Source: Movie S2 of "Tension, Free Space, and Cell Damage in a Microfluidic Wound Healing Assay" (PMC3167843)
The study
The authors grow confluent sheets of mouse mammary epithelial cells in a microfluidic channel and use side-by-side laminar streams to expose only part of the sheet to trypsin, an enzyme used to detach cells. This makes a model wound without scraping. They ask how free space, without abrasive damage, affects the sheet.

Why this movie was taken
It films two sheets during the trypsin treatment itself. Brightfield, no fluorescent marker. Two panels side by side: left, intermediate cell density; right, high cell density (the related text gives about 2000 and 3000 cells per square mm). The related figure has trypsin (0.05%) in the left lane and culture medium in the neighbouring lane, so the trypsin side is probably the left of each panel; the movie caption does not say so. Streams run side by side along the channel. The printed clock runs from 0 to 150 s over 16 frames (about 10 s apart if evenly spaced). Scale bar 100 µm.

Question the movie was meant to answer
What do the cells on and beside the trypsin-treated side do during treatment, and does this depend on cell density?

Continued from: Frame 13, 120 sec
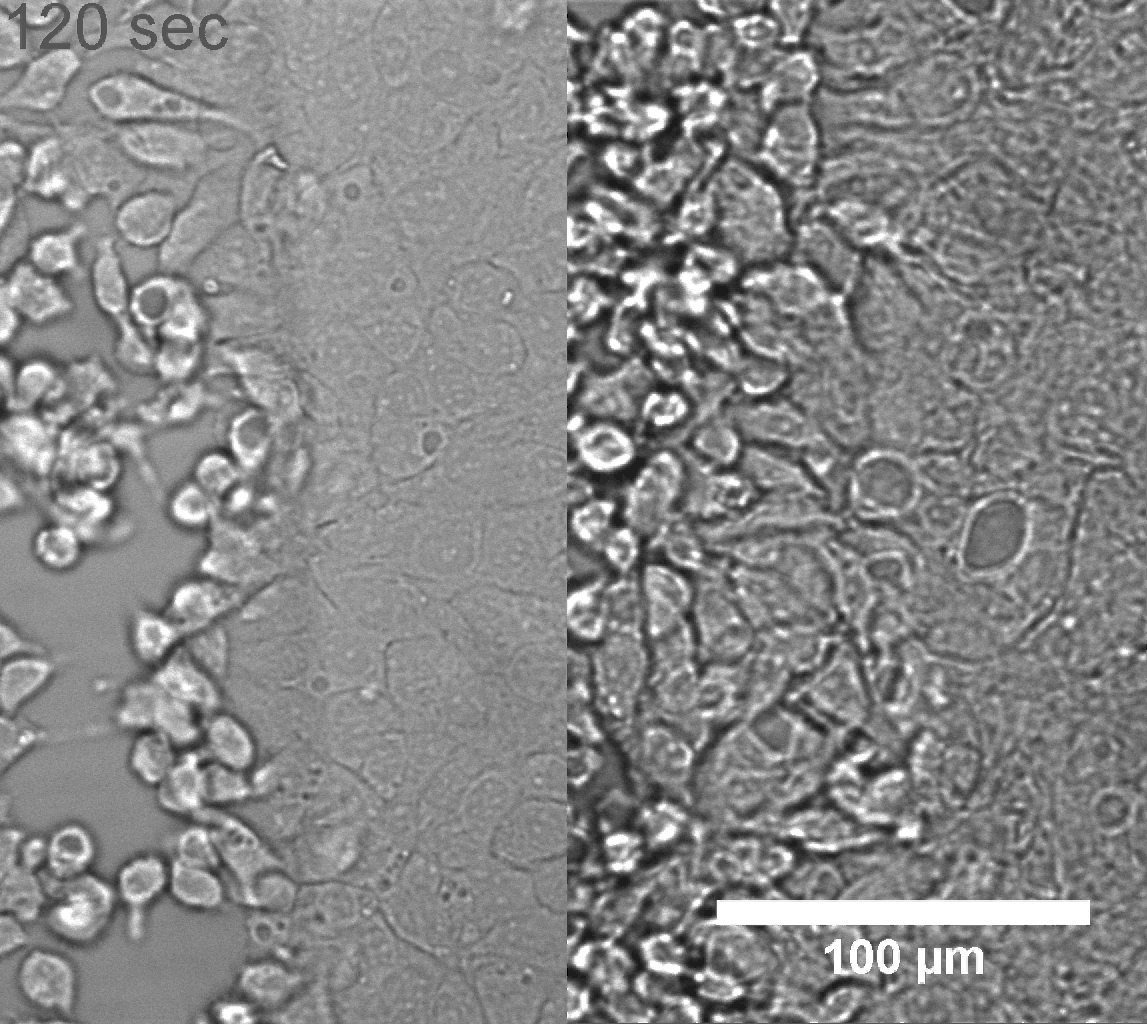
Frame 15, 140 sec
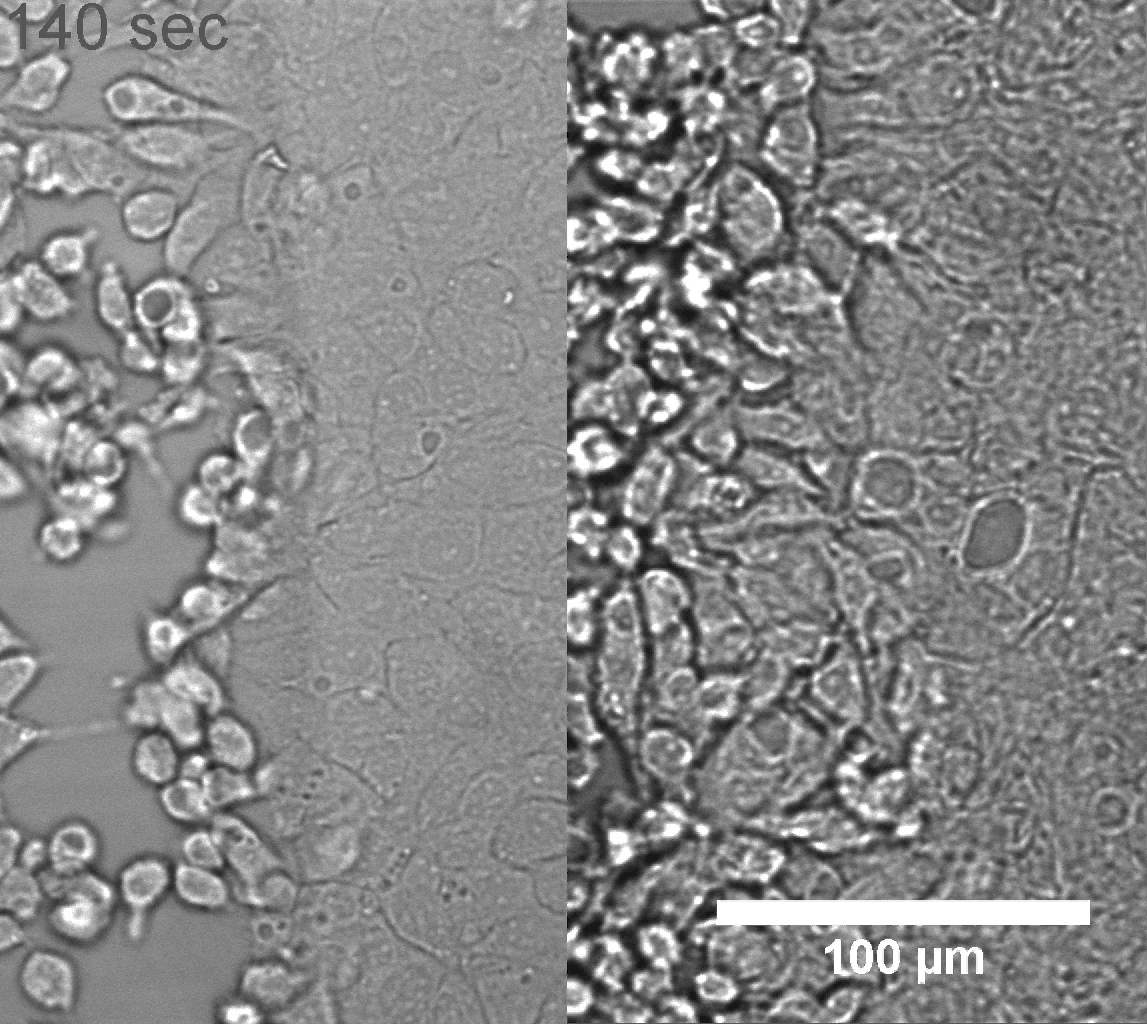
The dense sheet is now losing its bulk continuity on the probable trypsin side: cells contract as tight groups, and bare floor finally opens between them. At the upper end, crowded cells draw together and leave a gap, mostly in the last 10 seconds. A flat cell below them thickens, and a polygonal cell near the lower end becomes a long oval ringed by dark gaps. The edge of separation still holds, its fan of fine lines persists, and the attached layer beyond no longer moves, so the pause seen earlier has lasted. This favours a stream-set limit, though strong junctions could also stop it.

The vacuole that had rounded near the edge stays about as round; only its rim looks flattened where it faces the open border. Its host cell has probably not been stretched again, which fits a layer that has settled at a new balance.

In the intermediate-density sheet, boundary cells shift about 1-4 µm farther toward the medium side. Across the gap, the triangular cell that lost its strands retreats about 2 µm more, while the cell below it keeps its thread. Vacuoles in the flat sheet stay put.

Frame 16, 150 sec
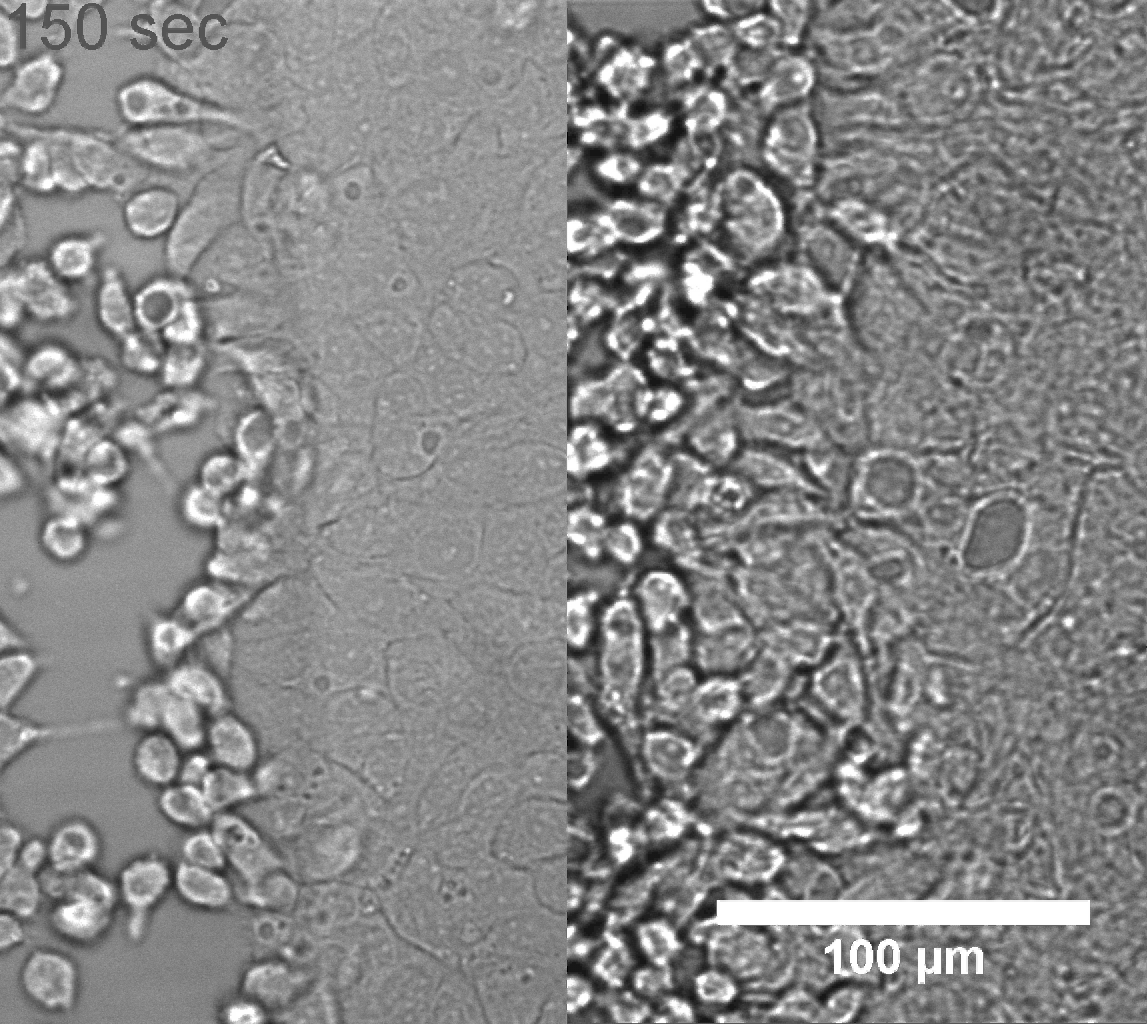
Recoil is winding down in the intermediate-density sheet, but cells that still have one firm hold keep contracting toward it. The tapered upper cell draws its blunt end about 4 µm toward the medium side, while its pointed tip stays anchored at the boundary. It shortens rather than being carried along, so its own actomyosin is probably pulling against surviving adhesions there. Rounded cells nearby shift only about 1 µm or less, and the lower thread persists.

In the dense sheet, contraction continues mainly among the crowded, already loosened cells, where outlines sharpen and small gaps open. The separation edge, its fan of lines, the deep vacuole and the rounded one beside the edge all stay put.

By the end, both sheets have loosened beside a neighbour layer that shortened toward the medium side but stayed joined, with no clear detachment or collapse of that layer. The dense cells separate later and remain more clustered, and their attached layer has moved more and to a greater depth: nearly 2 µm at 45-50 µm beyond the separation, against about 0.4 µm at that depth in the other sheet. Denser junctions may carry tension farther, but unmatched exposure timing, and recoil before filming began in the other sheet, could also explain the difference.

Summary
Mammary epithelial cells in a sheet pull on one another through cadherin junctions and on the floor through integrins. Trypsin cuts these holds, so stored actomyosin tension can be released without scraping. At 0 s, intermediate-density cells on the probable trypsin side were already contracting. By 40 s many were separate ovals with bare floor between them; by 80 s they had clustered. Around 80–120 s, bridges and tethers across the gap failed and both sides recoiled in opposite directions, which fits tension better than flow. A vacuolated boundary cell moved about 13 µm toward the medium side over the movie. The flat layer just beyond followed by about 2 µm, mostly in the first 40 s, fading to a few tenths of a micrometre about 50 µm in. The dense sheet stayed joined and still until about 50 s. At 60–100 s its junctions opened along a line several rows in: loosened cells recoiled toward the trypsin side, while the attached layer shifted toward the medium side, about 2–3 µm near the line, nearly 2 µm at the deep vacuole and about half a micrometre at the far side. The layer then stopped, and bare floor opened behind it by 140–150 s. Most separated cells stayed on the floor.

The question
Probable trypsin-side cells lose contacts, round up and cluster (0, 40 and 80 s). Cells beside them do not advance into the free space during treatment; they retract from it, still joined, and then hold. Retraction of this kind is seen in two other movies of the study. In Movie S1 the layer beside trypsin also shifts toward the medium side, fading within about 50 µm. In Movie S3, blebbistatin on one side lets cells move about 8 µm toward the untreated side over 43 min, as expected if contractile neighbours pull. Work on other epithelia also finds tension carried through adherens junctions and dependent on myosin (PMC4043320). Density seems to matter: dense cells separate later, expose less bare floor and show an attached layer recoiling to greater depth. But there is one sheet per density, digestion had begun before 0 s, so early recoil at intermediate density may be missing, and stream position and exposure were not shown to match.

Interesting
First, the dense sheet's attached layer recoils for only about 50 s and then stops, graded with depth. The distance over which the shift fades may reflect how stiff junctions share load with adhesion to the floor. I am sure of the movement, less sure that density sets its reach. Matched sheets filmed from before trypsin arrives, with traction microscopy, would test this.

Second, a vacuole beside the new edge changes from oval (0 s) to nearly round by about 90 s and stays so, while a deeper one stays angular. Vacuoles may report stretch of their host cell. I am fairly sure of the rounding, because the deeper vacuole did not round; its cause is a guess. Confocal stacks with and without blebbistatin would help.

Third, fine lines fan from the dense sheet's edge (about 90–150 s) as its two sides part, and in the intermediate sheet one thread persists from about 80 to 150 s. They may be retraction fibres, which HeLa cells also leave behind when an enzyme detaches them (PMC10165398), or taut folds. Live actin, integrin and membrane markers during trypsin would distinguish these.

